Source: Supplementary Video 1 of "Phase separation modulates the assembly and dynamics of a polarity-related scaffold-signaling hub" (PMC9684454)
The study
The authors study PodJ, a scaffold protein found at the swarmer (new) cell pole of the bacterium Caulobacter crescentus, and ask how it assembles, using purified protein and living bacteria.

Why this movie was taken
It is part of the basic description of the purified protein in vitro; there are no cells in the field. The protein is YFP-PodJ_N, the soluble cytoplasmic part of PodJ (residues 1-601) fused to YFP, made in E. coli and purified. Green is YFP fluorescence, so it shows where the protein is. The standard assay puts about 2 µl of 5 µM protein on a glass-bottom dish at about 25 °C, in 25 mM HEPES pH 7.5, 200 mM NaCl, 10% glycerol and 1 mM DTT, and images it on a confocal microscope with a 100× oil objective; the conditions for this particular movie are not stated separately. Single panel, 52 frames. Scale bar 10 µm. No clock is printed and the frame interval is not given.

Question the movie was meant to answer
What physical state is the protein in, judged from the shape, size and behaviour of the green objects over time?

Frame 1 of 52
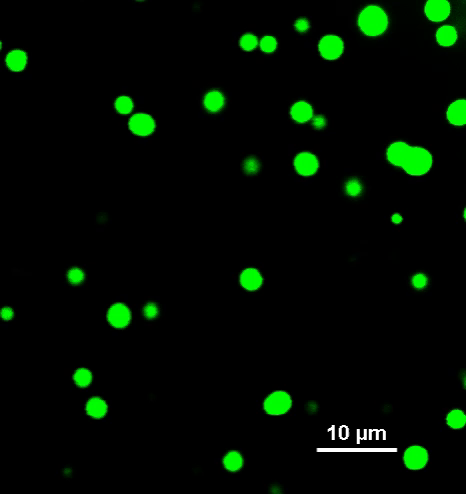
PodJ is a membrane-anchored scaffold that gathers signalling and polarity proteins at the new pole of Caulobacter. Here only its cytoplasmic part, residues 1-601 fused to YFP, is in buffer, without membrane, partners or cells. This part is rich in coiled coils and includes disordered sequence, so many weak contacts between molecules could probably hold it together. The movie asks whether the protein alone condenses, and whether the product is a liquid, a gel or a solid aggregate.

The protein has already demixed: YFP-PodJ_N is concentrated in separate bodies about 1-4 µm across, with very little signal in the dilute phase around them. Most have smooth, circular outlines, as expected when surface tension rounds a fluid, whereas solid aggregates are usually irregular. These bodies are wider than a Caulobacter cell, roughly 0.5 µm, so their size reflects the unconfined assay. The fainter, blurred ones probably lie outside the focal plane.

The most informative object is a pair of droplets joined by a broad, shallow neck, with a few slightly oval bodies elsewhere. The pair could be caught in coalescence or arrested as a gel; one frame cannot decide. A liquid should lose the neck and relax into one larger sphere. The signal looks saturated, so internal structure cannot be judged.

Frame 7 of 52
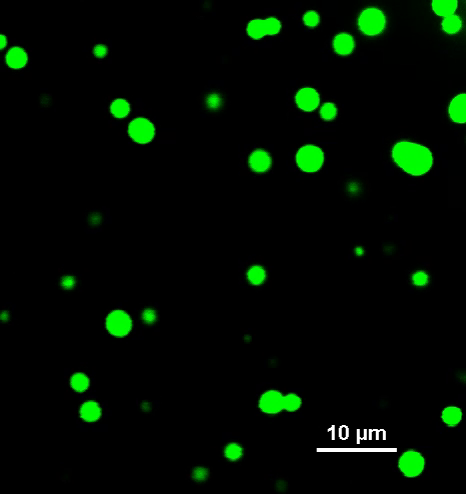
YFP-PodJ_N behaves as a fluid here: the two joined droplets are coalescing, which argues against the arrested gel I left open. Their neck has filled in steadily, leaving a smooth, egg-shaped body with no waist. Surface tension is probably pulling protein into the concave neck, which requires contacts between molecules to break and re-form. The body is not yet a sphere, so viscosity slows the last rounding; without a frame interval, that time cannot be turned into a viscosity.

New fusions are starting. Two small droplets that were separate near the top drifted together and now share a neck, and the oval droplet near the bottom has become rounder while a smaller neighbour joined it. At the upper-right edge of the field, two larger droplets that began with a gap between them have just met. These necks are young, so adhesion without full mixing remains possible until they relax. Other close neighbours stay separate, perhaps because they lie at different heights. Droplets that brighten or fade are probably drifting through the focal plane, rather than growing or dissolving.

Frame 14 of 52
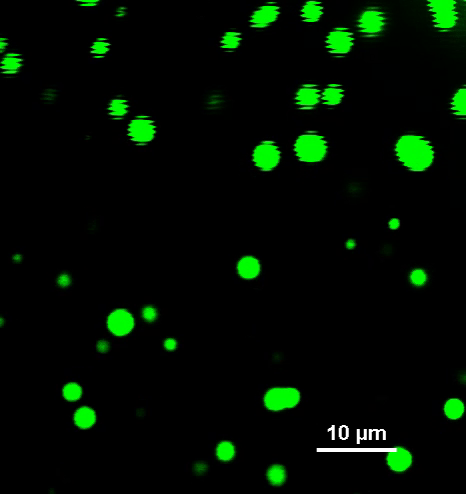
The young contacts seen at frame 7 are true fusions: YFP-PodJ_N flows between the droplets instead of merely gluing them together. The lower pair has lost its narrow neck and become a short capsule with only a slight waist, and the upper pair has merged into an elongated oval. The older egg-shaped body has also shortened, but it is still about 1.2 times longer than wide. Several bodies at different stages are thus following the same course, from neck to capsule to oval, as expected if surface tension drives the flow and viscosity limits its rate.

The jagged edges are a scan-line artefact, not roughening of the droplets: all bodies in the affected rows share them, and those lower in the field are smooth again.

The two neighbours above the centre have stayed about 3 µm apart, centre to centre, since frame 7. The smaller one has brightened and swung level with the larger as it came into focus, and they still appear as two separate bodies. Droplets that look larger or newly arrived have probably moved into the focal plane, although growth cannot be excluded.

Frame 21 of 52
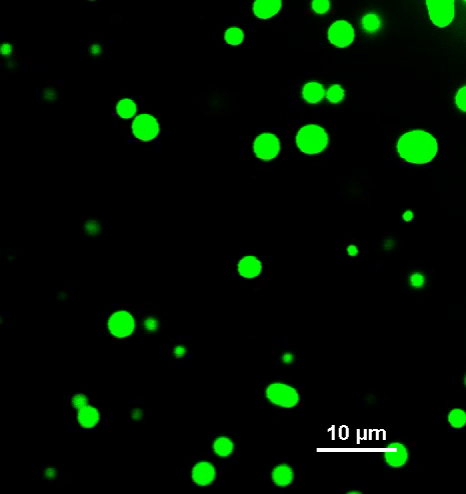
YFP-PodJ_N is still flowing within its fused droplets: the lower pair has lost its waist and relaxed from a capsule into a smooth oval, and the pair at the upper-right edge has gone from touching spheres to a single body with straight, waistless sides. Both changes occurred without arrest, which supports a viscous liquid held by contacts that break and re-form. The upper pair has moved partly out of the field, so its rounding can no longer be followed.

The large older body is still clearly oval, and its long axis has turned. Its last rounding is slow, as expected because the driving curvature differences shrink and larger droplets relax more slowly. Partial gelation or drag at the glass could also contribute.

Touching does not guarantee immediate fusion. The lower-left pair has met without forming a broad neck, and its smaller partner is dimming, so it is probably at another height. The close pair above the centre now barely touches; a thin buffer film may still separate the two droplets.

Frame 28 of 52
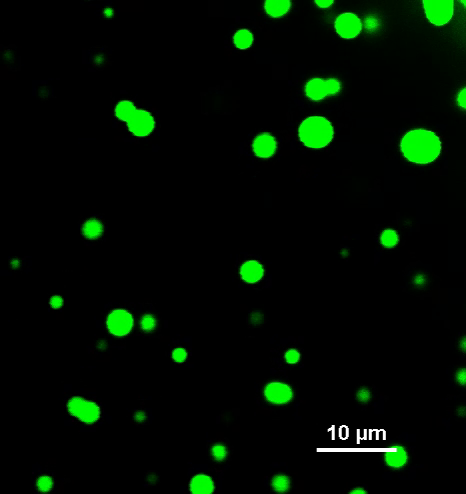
YFP-PodJ_N droplets that were separate or only in contact are now joining. In the upper-left pair, the narrow gap closed and a bridge appeared at about frame 23; it has since widened from about 0.5 to 2 µm. Both droplets stayed sharp, so this is fusion rather than overlap in depth, and surface tension began to open the neck soon after contact. The pair above the centre has gone from a point of contact to a thick neck, although its smaller lobe has dimmed. The lower-left pair has become a short capsule with a shallow waist; its dim partner returned to focus as they merged, so its dimming meant a different height. Any buffer film between these droplets has probably drained.

Older fusions keep relaxing: the lower oval has shortened, but its cross-section has also shrunk by about a fifth, so part of this change is a shift in depth. The largest body has changed very little and remains slightly oval, consistent with slower relaxation at larger size, though drag at the glass or local stiffening is not excluded.

The droplet that brightened at right probably entered the focal plane, since its small neighbours faded without visibly joining it.

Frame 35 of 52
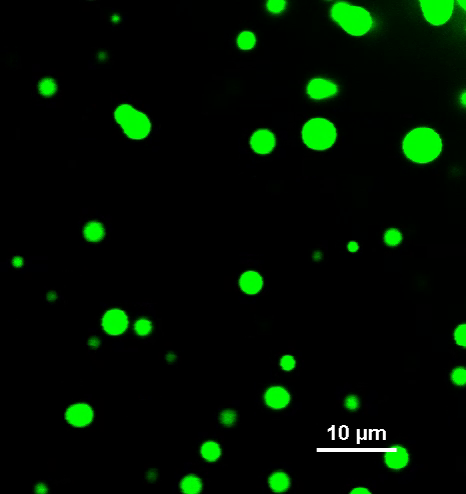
YFP-PodJ_N keeps flowing after contact: the upper-left fusion has opened its notch into a broad, shallow waist. The pair above the centre has lost its neck and become a teardrop. Its smaller partner is probably emptying into the larger one, because stronger curvature gives it higher internal pressure. The lower-left capsule is now a smooth oval.

The largest body, which I described as barely changing, has rounded further. That weakens the case for local stiffening and fits a viscous liquid whose larger droplets relax more slowly. The lower oval also looks close to round, but its cross-section is now smaller than that of its larger parent alone, so the focal plane no longer cuts through its middle and its shape is less certain.

A new fusion has begun near the top, where a dim droplet brightened beside a larger one and now forms a thick lobe on it. The main body also looks wider, but whether it absorbed its dim neighbour on the other side or lies over it is unclear. Haze has spread from the upper-right corner, where the edge body is widening; it is probably out-of-focus light from a large mass of condensate there, since the buffer elsewhere stays dark.

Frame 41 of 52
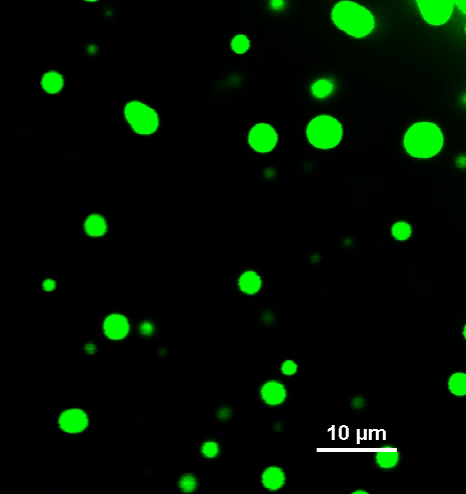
YFP-PodJ_N is still fluid late in the movie: two fusions lost their waists over this interval. The upper-left pair has gone from a waisted body to a smooth egg shape, and the lobe near the top has been drawn into its larger partner, leaving a broad oval. These late fusions progress over roughly as many frames as the early ones, so the condensate shows no obvious hardening, although differing droplet sizes make this a rough comparison. The broad oval also gained about 14% in cross-section, so it may be taking in its hidden neighbour as it rounds.

The teardrop above the centre has lost its tip and looks compact, but its outline also shrank and blurred. Fusion conserves volume, so it has probably shifted in depth, and its rounding cannot be read from shape alone. A separate dim droplet also came up against its upper side. The lower-left oval turned without clearly rounding further; tumbling may hide slow relaxation.

Several small droplets faded without touching a neighbour, and one beside the lower-left round droplet faded and then returned, which favours movement through the focal plane over dissolution.

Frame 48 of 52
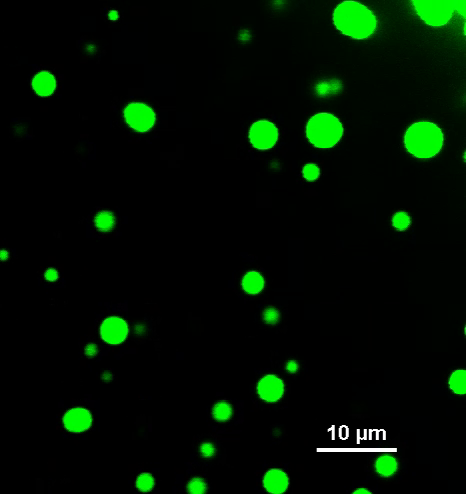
YFP-PodJ_N continues its late fusions, so the condensate still flows near the end of the movie. The upper-left fused body has gone from an egg shape to a plump oval, its length now about 1.2 times its width. Its cross-section is about 3.8 µm across, the size expected if its two parents pooled their volumes, which supports true coalescence. The broad oval near the top has become shorter and fuller as surface tension reduces its surface area. It has also gained about a tenth in cross-section, which rounding alone need not give.

The lower-left oval has kept an elongation of about 1.2 through the interval, although it is no larger than the upper-left body that relaxed to the same shape. Size therefore does not explain the delay; glass drag, local stiffening or turning in depth could.

The body above the centre now appears as two dim, unequal lobes. A simple liquid would not split on its own; the second lobe is probably the dim droplet that had arrived beside it, now clear of the older body as that one sinks or rises out of focus.

One small droplet at right almost vanished and then returned in place, further favouring movement through focus over dissolution.

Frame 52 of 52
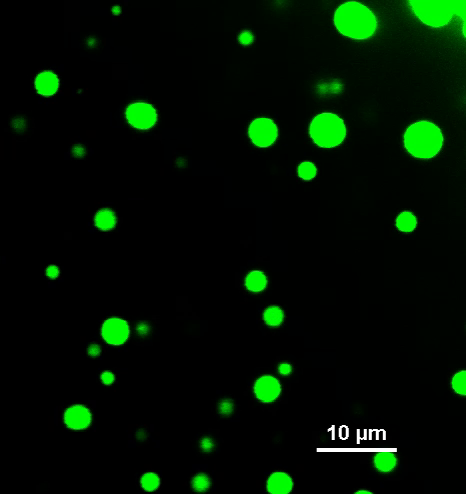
YFP-PodJ_N remains fluid to the last frame, with slow rounding and no clear new fusion. The lower-left oval is slightly less elongated, about 1.1 times longer than wide, but its shape wavers from frame to frame, so this only weakly argues against local stiffening. The upper-left body is still slightly oval and its long axis has turned. The broad oval near the top has rounded a little further.

The two dim lobes above the centre have become more distinct and similar in brightness. They are probably two out-of-focus droplets side by side, so the fate of the earlier teardrop stays unresolved. Small droplets brightened or dimmed without contact, as expected for movement through focus.

The body at the upper-right corner has widened and appears to be joining its neighbour at the field edge, within the strongest haze; this is probably a growing mass of condensate, only partly in view.

Overall, the movie supports a viscous liquid condensate formed without membrane or partner proteins. It does not measure molecular exchange inside droplets, or show that PodJ is liquid at the cell pole.

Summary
PodJ's cytoplasmic part, fused to YFP, separates into protein-rich droplets in dilute buffer without membrane or partner proteins. Weak contacts, probably through coiled coils and disordered sequence, could hold the molecules together while still letting them rearrange. In other work, removing coiled coils 1-3 from a similar PodJ fragment about doubled the concentration needed for droplets, and the fluorescent protein alone formed none [PMC8980812]. The frame interval is unknown, so times are frame numbers.

At frame 1 most bodies are already round, and one pair shares a neck. That neck fills by frame 7, and the fused body rounds slowly until about frame 46. A lower pair passes from necked contact (5-7) to capsule (14) and oval (21); it ends as a near-sphere, although it shifts in depth between about 21 and 40. Upper-left neighbours join at about frame 23, are egg-shaped at 41 and slightly oval at 52. A pair at the upper-right edge meets at 7 and is waistless by 21. A broad body near the top forms by fusion at about 34 and keeps rounding. Surface tension probably drives these changes, with viscosity setting their pace. The pair above the centre stays unresolved.

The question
YFP-PodJ_N behaves as a viscous liquid condensate. Smooth circular outlines (frame 1) suggest fluidity, but fusion is the stronger evidence: separate droplets touch, form a neck, lose it and relax toward one sphere. The upper-left pair (21, 23, 28, 35, 41, 48) shows this best, ending near 3.8 µm, the width expected if its two parents pooled their volumes; the lower pair (5, 7, 14, 21) shows the early steps. Solid aggregates or a fully arrested gel would have kept their necks. A similar PodJ fragment with a different tag also fused and rounded, over about 12 minutes [PMC8980812].

The movie answers the question clearly for shape and flow, but only partly for material properties. It gives no viscosity or molecular exchange rate, cannot exclude some elasticity, and does not show that full-length PodJ is liquid in cells. A companion bleaching movie adds exchange: bleached regions regain most of their signal within about 20 s, though its saturated display prevents an exact rate.

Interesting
1. Fusion seems limited more by meeting than by merging. The upper-left neighbours sat about half a micrometre apart at frames 1 and 21, then formed a 2 µm neck within about five frames of contact. A gap that wide is too large for surface charge to act across at 200 mM salt, so slow drift or drag at the glass is more likely. The lower-left pair touched at about 18 without a broad neck until 28, but height differences may explain that. Confidence is moderate. Bringing droplets together with optical tweezers would separate approach from film drainage.

2. Droplets near the upper-right corner gain size while others do not. The large fused body ends about 4.9 µm wide, against about 4.2 µm expected from its parents; the round droplet near it widens from 3.1 to 4.6 µm without a clear in-plane fusion. Haze spreads from the same corner, while a droplet near the field centre barely changes. They could be absorbing droplets from another height, spreading on glass or drawing on a large condensate there; focus and saturation could mimic part of it. Confidence is low to moderate. Unsaturated z-stacks on passivated and bare glass would separate these.

3. Fused bodies of similar size finish rounding differently. The lower-left body reached a length-to-width ratio of 1.2 by frame 34 and stayed at 1.1-1.2 to the end, whereas the lower body reached about 1.0. Glass drag, turning in depth or a viscoelastic response could explain it; in other condensates, slow stress relaxation lengthens fusion beyond the purely viscous prediction [PMC8514506]. Confidence is low. Timed fusions away from glass, with FRAP on individual droplets, would test it.

